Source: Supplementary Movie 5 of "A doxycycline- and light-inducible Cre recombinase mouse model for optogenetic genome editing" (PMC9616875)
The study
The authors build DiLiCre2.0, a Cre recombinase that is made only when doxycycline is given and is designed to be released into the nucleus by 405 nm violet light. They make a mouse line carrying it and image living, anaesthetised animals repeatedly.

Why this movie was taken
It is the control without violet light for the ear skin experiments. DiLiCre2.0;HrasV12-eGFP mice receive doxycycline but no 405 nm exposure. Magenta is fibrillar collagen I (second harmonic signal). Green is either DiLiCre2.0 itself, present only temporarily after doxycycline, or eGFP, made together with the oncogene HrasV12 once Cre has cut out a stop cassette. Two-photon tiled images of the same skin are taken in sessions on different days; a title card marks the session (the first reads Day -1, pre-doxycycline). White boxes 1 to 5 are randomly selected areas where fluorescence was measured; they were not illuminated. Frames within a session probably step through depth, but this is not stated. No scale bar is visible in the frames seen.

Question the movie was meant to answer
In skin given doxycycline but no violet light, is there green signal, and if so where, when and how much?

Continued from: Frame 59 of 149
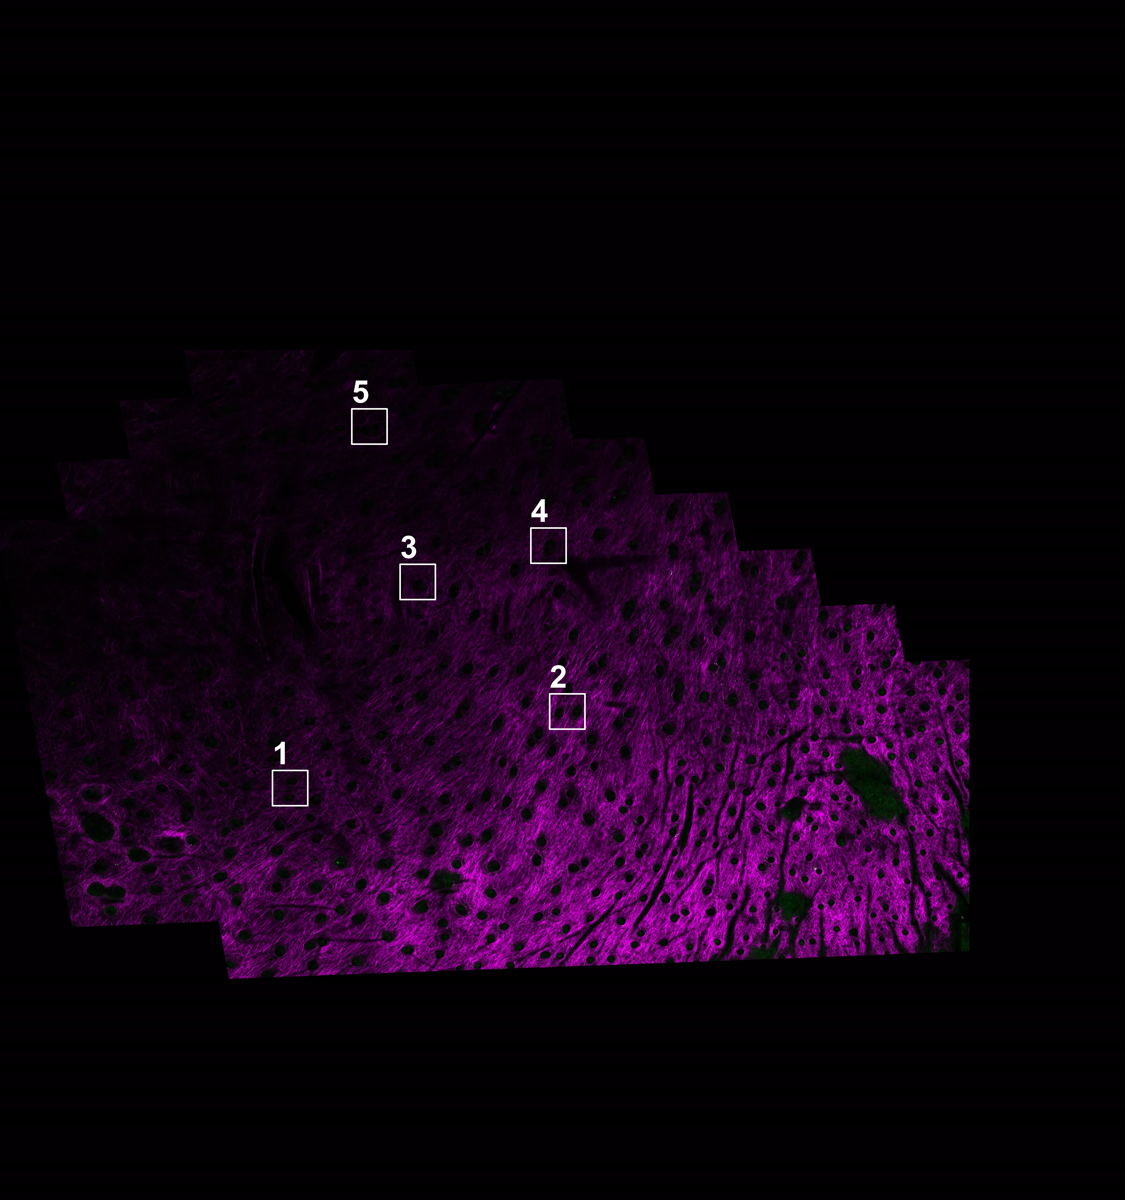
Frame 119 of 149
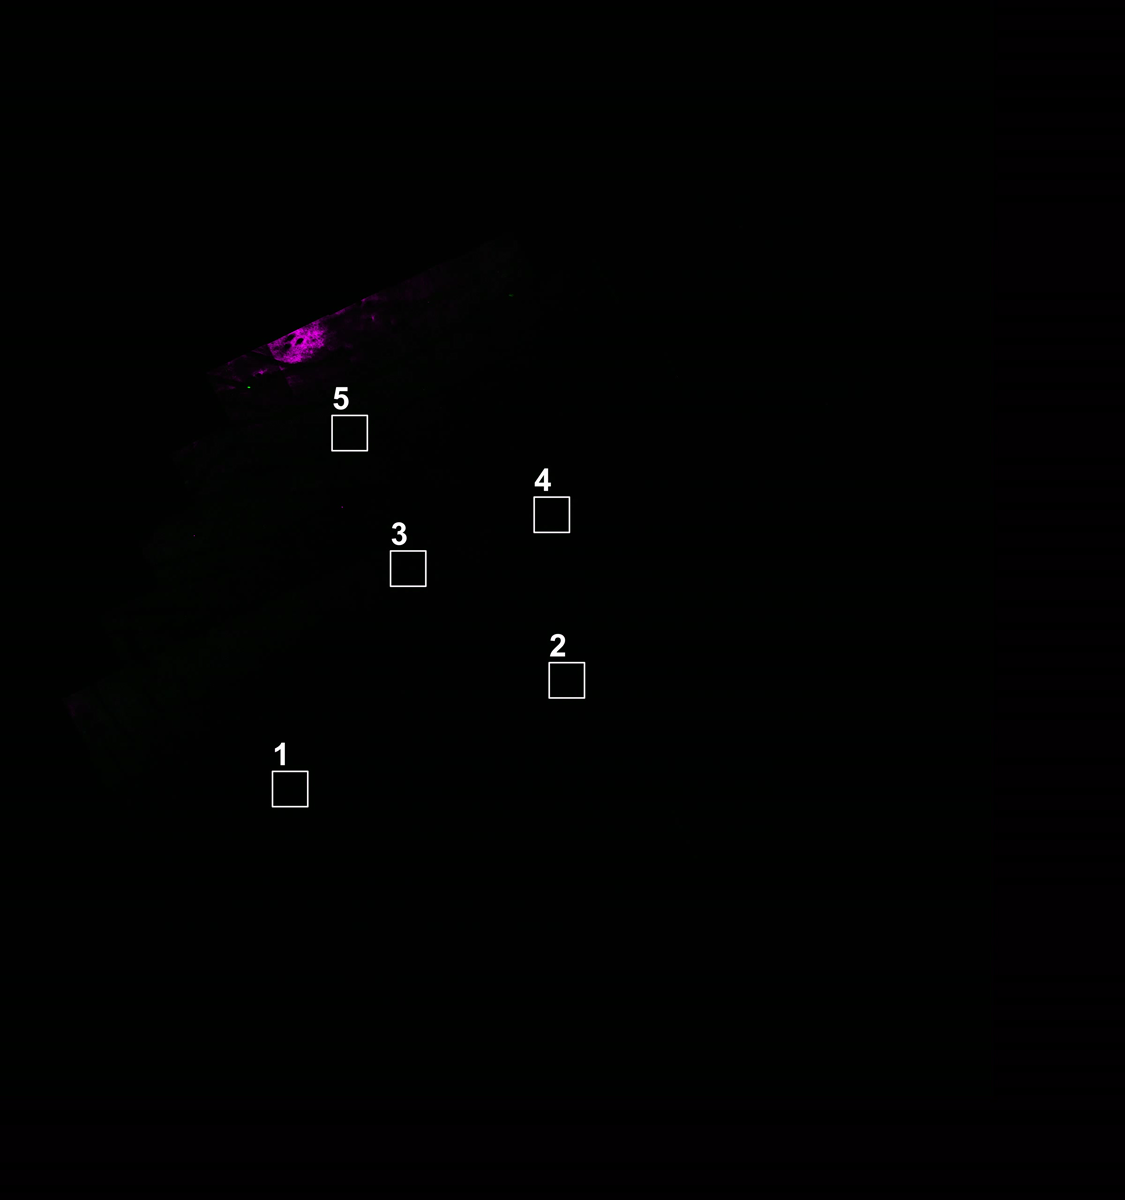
The skin is now at Day 8, and a whole Day 3 session has passed since the last note. By Day 3 the epidermal haze had fallen back almost to its untreated level at matched depth, and the follicles no longer glowed above the matrix. Loss of both within three days is what transient DiLiCre2.0 would do as doxycycline clears and the protein is degraded, although clearance of fluorescent doxycycline would look similar.

One signal outlasted the haze. Cell-sized, round spots were still scattered through the Day 3 epidermis at nearly their Day 0 density, many visible in two or more planes, and one lay inside area 1. They could be single keratinocytes that recombined without light, cells still holding much DiLiCre2.0, or immune cells or debris; none formed a clone. Dermal granules persisted beside area 3 and later toward the far margin, as before doxycycline.

Day 8 has so far shown only very faint haze and one or two specks, with collagen reached as a small patch beyond area 5, so the five areas are not yet informative.

The deep Day 0 dermis had meanwhile revealed a long, forked channel between areas 1 and 3 and another beside area 2, edged by thin, parallel collagen lines. Long channels came up again at depth on Day 3, supporting stable vessels or vessel–nerve bundles in collagen sheaths.

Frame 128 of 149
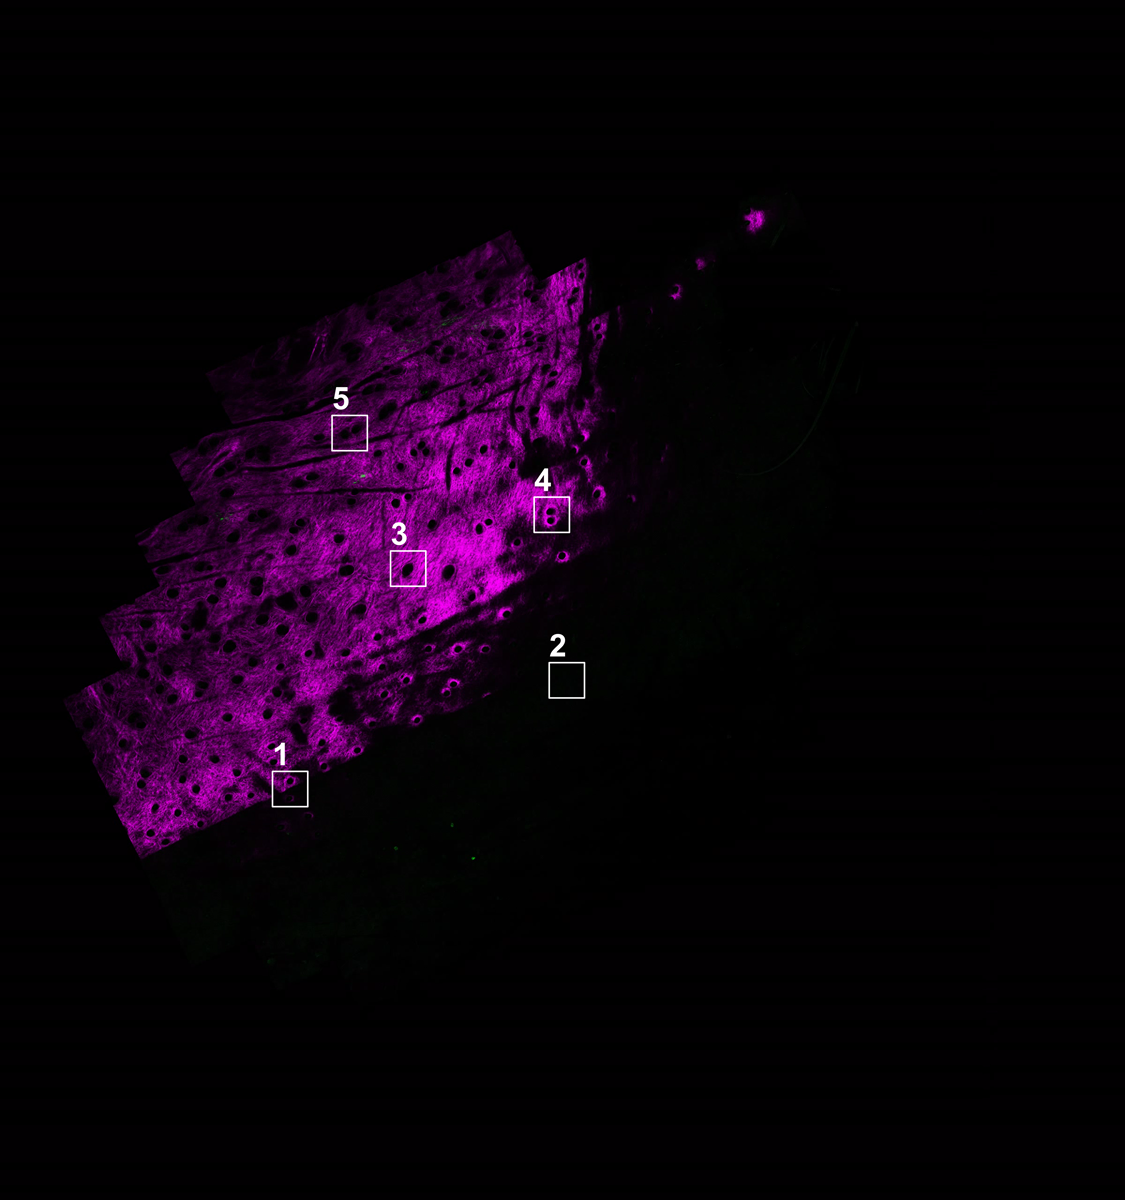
On Day 8 the dermis, though still almost free of reporter-positive cells, shows a few small, irregular signals within the collagen: between areas 5 and 3, farther toward the near edge of the ear, and above area 5. The one between areas 5 and 3 persists through neighbouring planes, so it is a real structure and not noise. It could be a rare dermal cell or small group expressing eGFP after light-independent recombination, but granules in this channel were already in the dermis before doxycycline, so autofluorescent immune cells, pigment or a hair fragment fit as well. Nothing here resembles an expanding epidermal clone.

The round epidermal spots of Day 3 have mostly gone; only a few remain, one of them briefly inside area 1 before dermis was reached there. If they were recombined keratinocytes, most have probably been shed or lost rather than grown. Areas 3, 4 and 5 have reached dermis without distinct positive cells; area 1 is only partly reached, and area 2 not yet. Area 4's paired follicles, again ringed by collagen but no longer glowing, show that the same anatomy persists between sessions. The epidermis still ahead of the dermis has only very faint haze and a hair-like filament, which fits DiLiCre2.0 having declined, though weak autofluorescence alone would look the same.

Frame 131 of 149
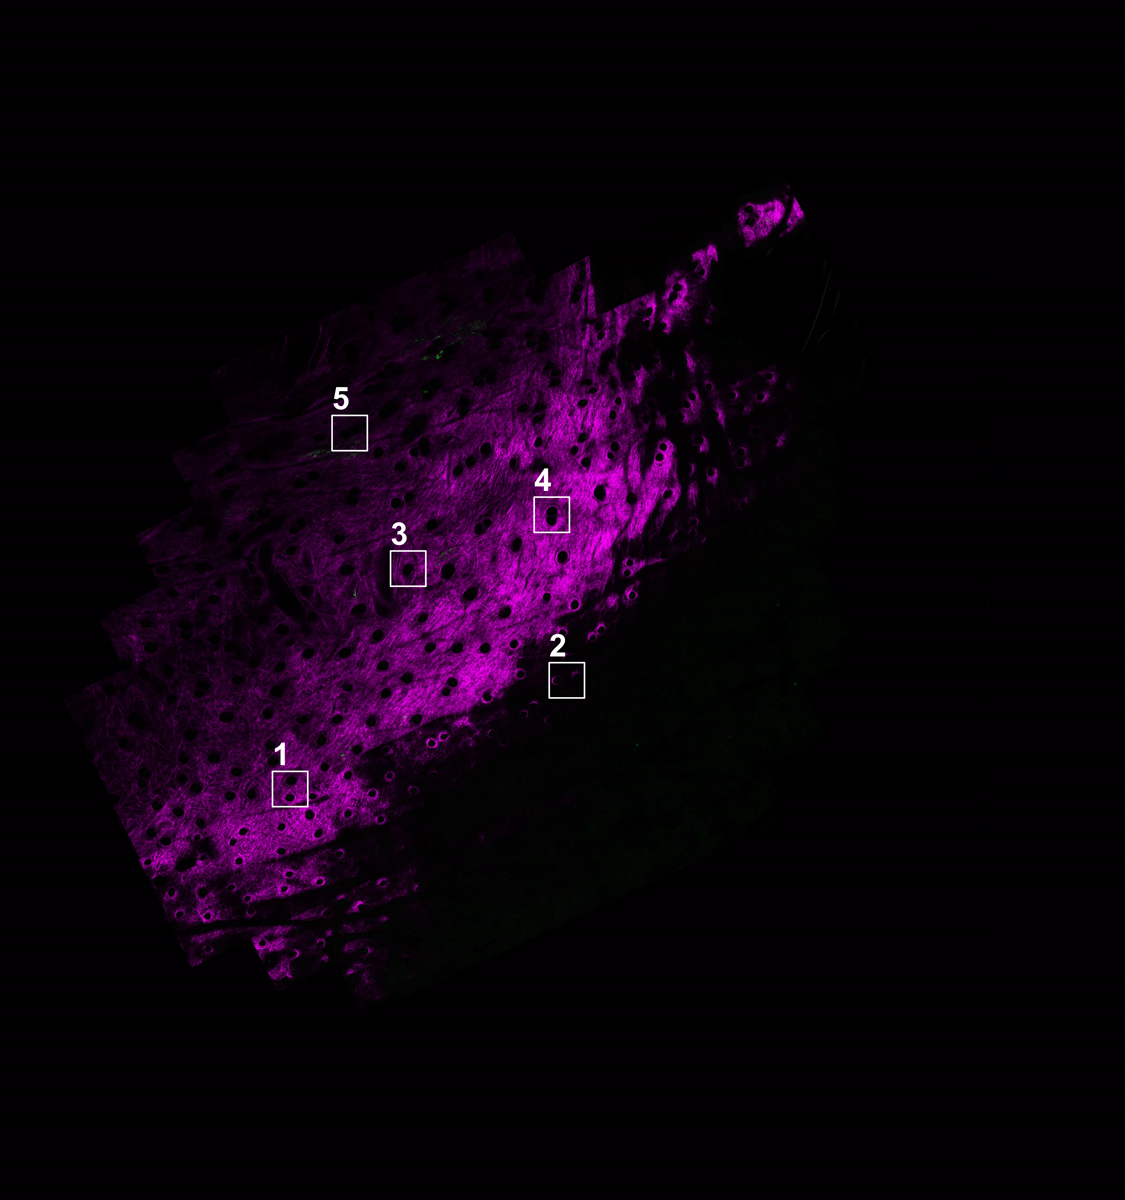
The deeper dermis now reveals more sparse reporter-channel signal, as granular streaks and spots beyond area 5, just under its lower edge and near area 3. The cluster beyond area 5 grows over successive planes and runs roughly along the collagen grain, while the original spot between areas 5 and 3 gives way to a streak closer to area 5. Structures lying at depth, or running obliquely through it, explain this better than surface debris. They could be dermal or perivascular cells carrying eGFP after light-independent recombination. Dermal granules of similar peak brightness were present before doxycycline, however, so their presence alone is no evidence for it; what differs is that these are larger and drawn out into streaks. Autofluorescent macrophages or pigment remain at least as likely. They are scarce, and none lies clearly inside the five areas.

The epidermis ahead keeps only its very faint haze and a few specks, without visible clones. Area 2's follicles are just gaining collagen rims, and area 4's pair merges into one gap again. The spindle-shaped channel beside area 3 reappears, so it is stable deep anatomy, probably a vessel.

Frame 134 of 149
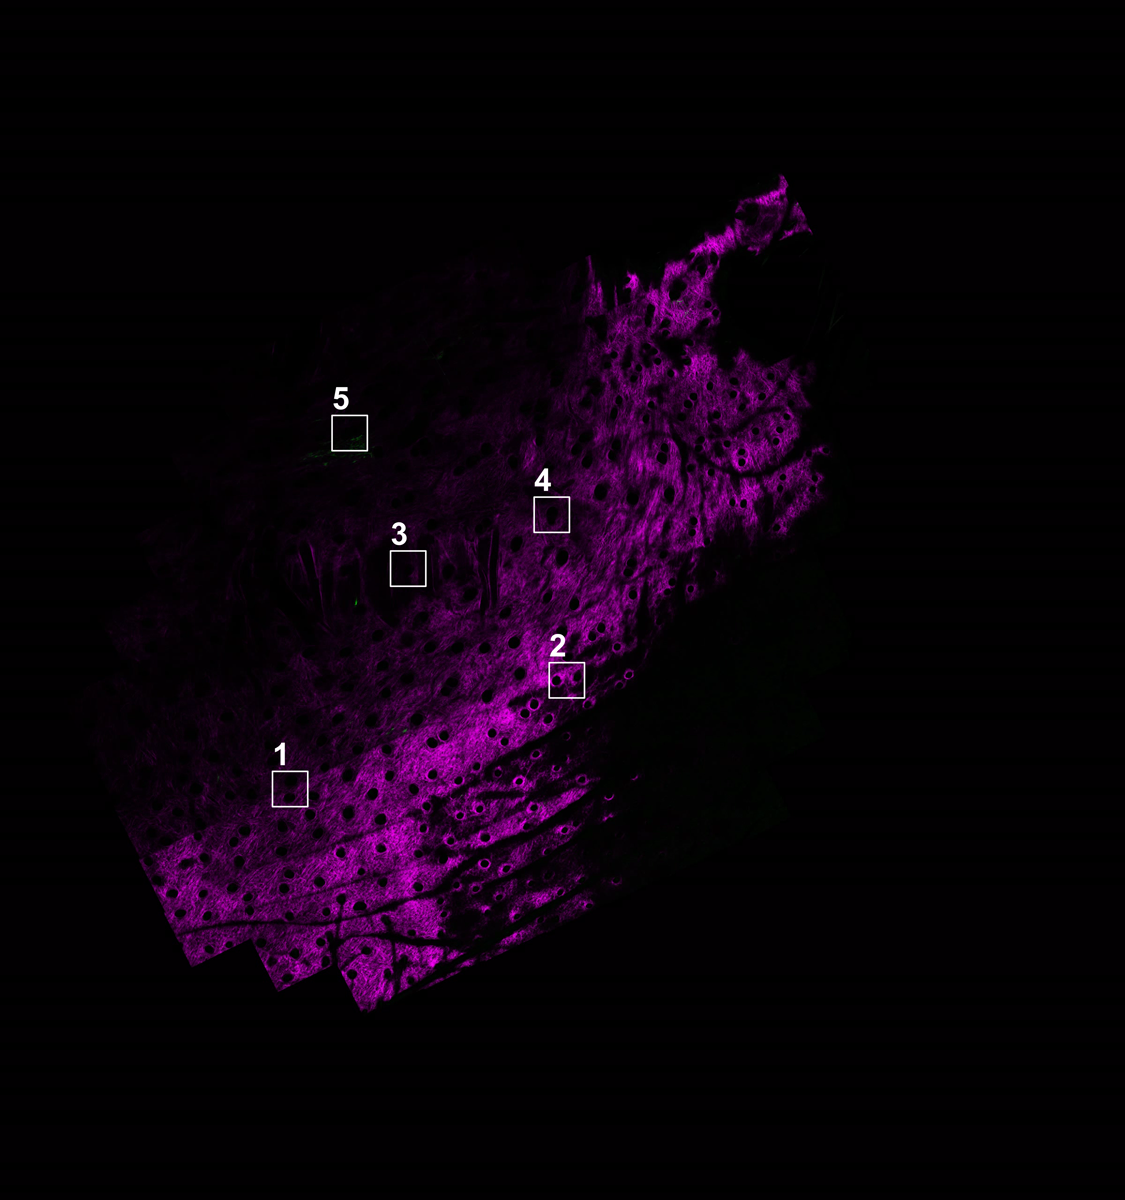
The deep dermis now brings its sparse reporter-channel signal into a measured area: the granular streak under area 5 extends into its lower part, so that area is no longer clearly negative. The cluster beyond area 5 fades over the same planes, placing these sources at different depths. Near area 3, an elongated spot persists through successive planes between long, collagen-edged channels that sharpen on both sides of the area, probably vessels or vessel–nerve bundles. A perivascular macrophage or other stromal cell would fit, carrying either autofluorescence or eGFP after recombination without light; position alone cannot decide. A few specks also appear in the dermis between areas 1 and 2, and a new granular cluster begins near the upper rim of the ear beyond area 4.

The epidermis still to be crossed keeps only very faint haze, with no visible clone, so any leak looks rare. Collagen completes its rims around area 2's follicle pair, and areas 1 to 4 show no distinct positive cells. Collagen fills the ridges between furrows beyond areas 1 and 2, again supporting folded skin.

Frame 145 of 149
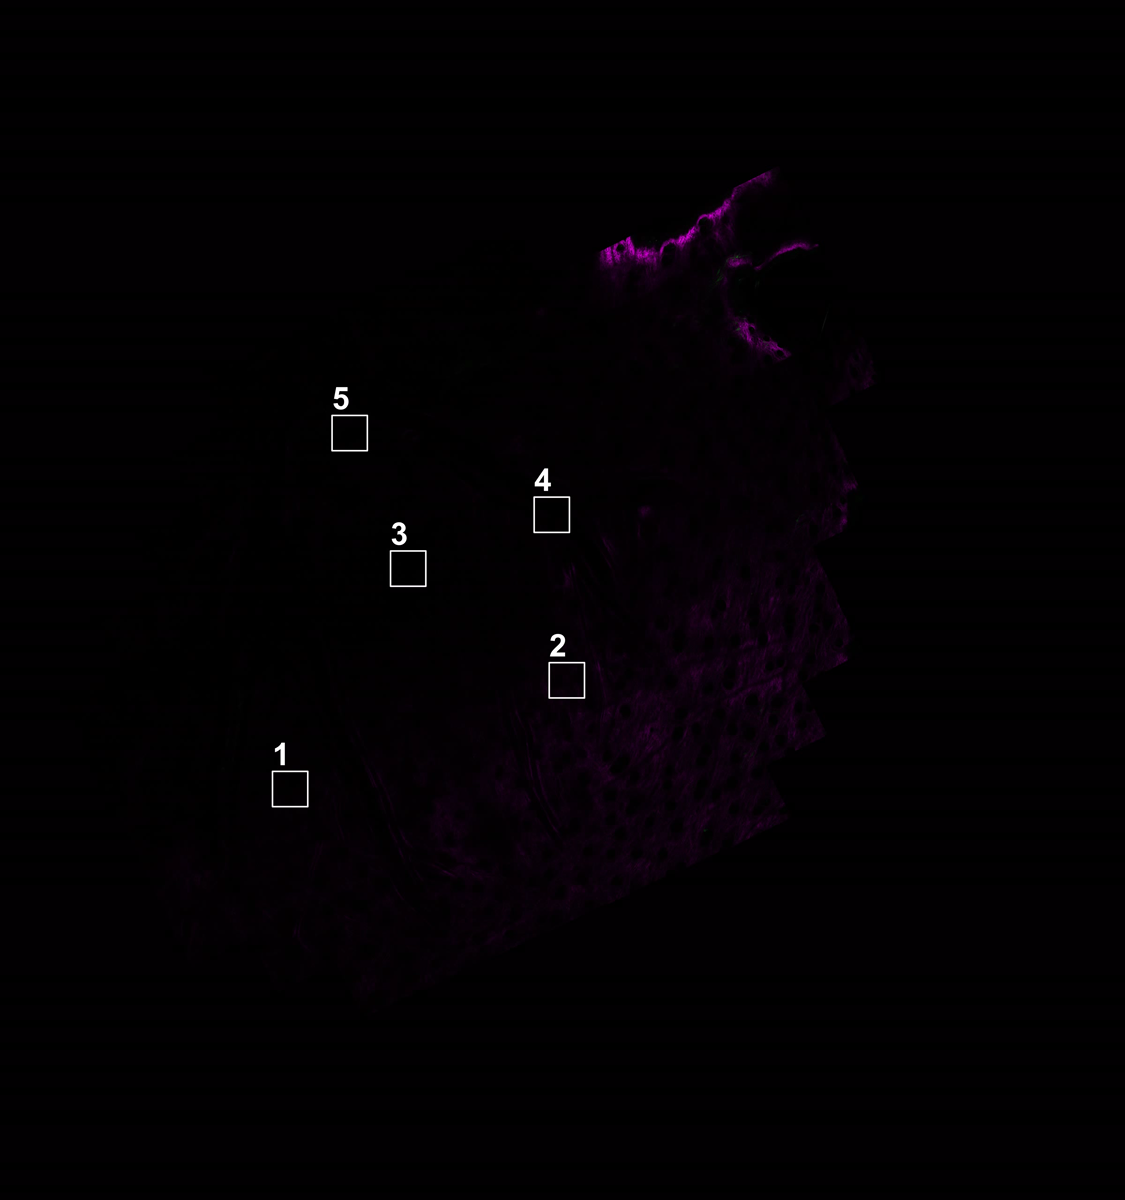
The remaining skin passes from epidermis into dermis without revealing an expanding eGFP clone, so any recombination without light still looks rare. The dermis does yield more of its granular signal: a cluster near the upper rim beyond area 4 brightens to become one of the strongest of the day and then fades with depth, and short streaks and specks follow it along the far margin. Faint streaks also show deep above area 5 and beside a vessel-like channel near area 1. These resemble the earlier dermal streaks, so stromal cells with either autofluorescence or eGFP fit them all. The streak at area 5 and the spot near area 3 are gone in the deeper planes, which fits sources of limited depth. Areas 1 to 4 showed no distinct positive cells in the dermis, but all five areas are now so dim that deep weak signal could be missed.

The collagen-edged channels appear progressively farther from areas 3 and 4, toward and past area 2, as the plane descends through tilted skin. A long forked channel runs down from near area 5, with the course it had on Day 0, so these are stable vessels or vessel–nerve bundles of the deep dermis, sectioned piece by piece. The parallel furrows narrow as collagen closes in, again fitting folds. Bright collagen persists only at the upper rim beyond area 4, probably where the skin is folded or lies lowest.

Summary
The mouse ear skin carries a two-lock switch: doxycycline should make fluorescent DiLiCre2.0, and violet light should free it into the nucleus, where excision turns on HrasV12 and eGFP permanently. Here only the first lock was opened, and the skin was seen in four sessions.

On Day -1 (frames 1–39), it showed very faint haze, hair-like filaments and fine dermal granules, clearest at frames 23–27. On Day 0 (frames 40–78), a haze with cell-sized spots filled the layer above the dermis, about five times brighter than before at matched depth, and hair follicles glowed about twice as brightly as the matrix around them. By Day 3 (frames 79–114), haze and follicle signal had fallen almost to baseline, but round epidermal spots remained at nearly their Day 0 density. By Day 8 (frames 115–149), those spots had almost gone, no epidermal clone had formed, and sparse, larger streaks appeared in the dermis.

Apparent collagen growth and loss within sessions reflect changing depth. Follicles and deep, probably vascular channels kept their pattern across sessions.

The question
Largely answered, within limits. Yes, there is reporter-channel signal without light. Where and when: most of it is weak and epithelial, in epidermis and follicles, present on Day 0 and nearly gone by Day 3. That fits transient DiLiCre2.0, although fluorescent doxycycline could share that time course. How much: haze peaked at about 5 times baseline on Day 0, 1.2 times on Day 3 and equal to it on Day 8. Spots seen in at least two planes numbered about 2, 59, 29 and 4 in the four sessions, the Day 3 field being about 60% as large. The five areas followed the haze; apart from follicle signal and granules, they held one spot in area 1 (frame 84), another there on Day 8 (frame 125) and a streak in lower area 5 (frames 132–135). Rare recombination without light is possible but not shown. The shared channel, dim deep planes and display values that are not calibrated limit the conclusion; brief single-frame bursts of points (frames 18 and 121) were not counted.

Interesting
First, cell-sized epidermal spots outlasted the haze, staying through Day 3 and nearly disappearing by Day 8. They could be keratinocytes that recombined without light and were then shed, cells slow to clear DiLiCre2.0, or immune cells. In the authors' illuminated animal, similar spots also lie outside the treated areas on Day 2 (Supplementary Movie 4). Confidence in identity is low. Cre and GFP staining with keratin and immune markers, and genotyping sorted cells for stop-cassette excision, would separate these.

Second, dermal granules were present before doxycycline, so the Day 8 streaks cannot be taken as recombination merely because they glow. Macrophages gather around follicles in mouse ear dermis and are autofluorescent (PMC8093439), which fits some of them. The Day 8 streaks are larger and more elongated, and the illuminated animal has many more on its Day 8, so a recombined stromal cell stays possible. Spectral imaging and anti-GFP with macrophage markers, with Cre-negative and no-doxycycline littermates, would decide.

Third, collagen rims around follicles came into focus before the surrounding matrix, in all four sessions. The dermis may rise around follicles, or their sheaths may be denser. The pattern is reliable; its cause is not. Cross-sectional reconstructions and collagen staining with a basement-membrane marker would decide.

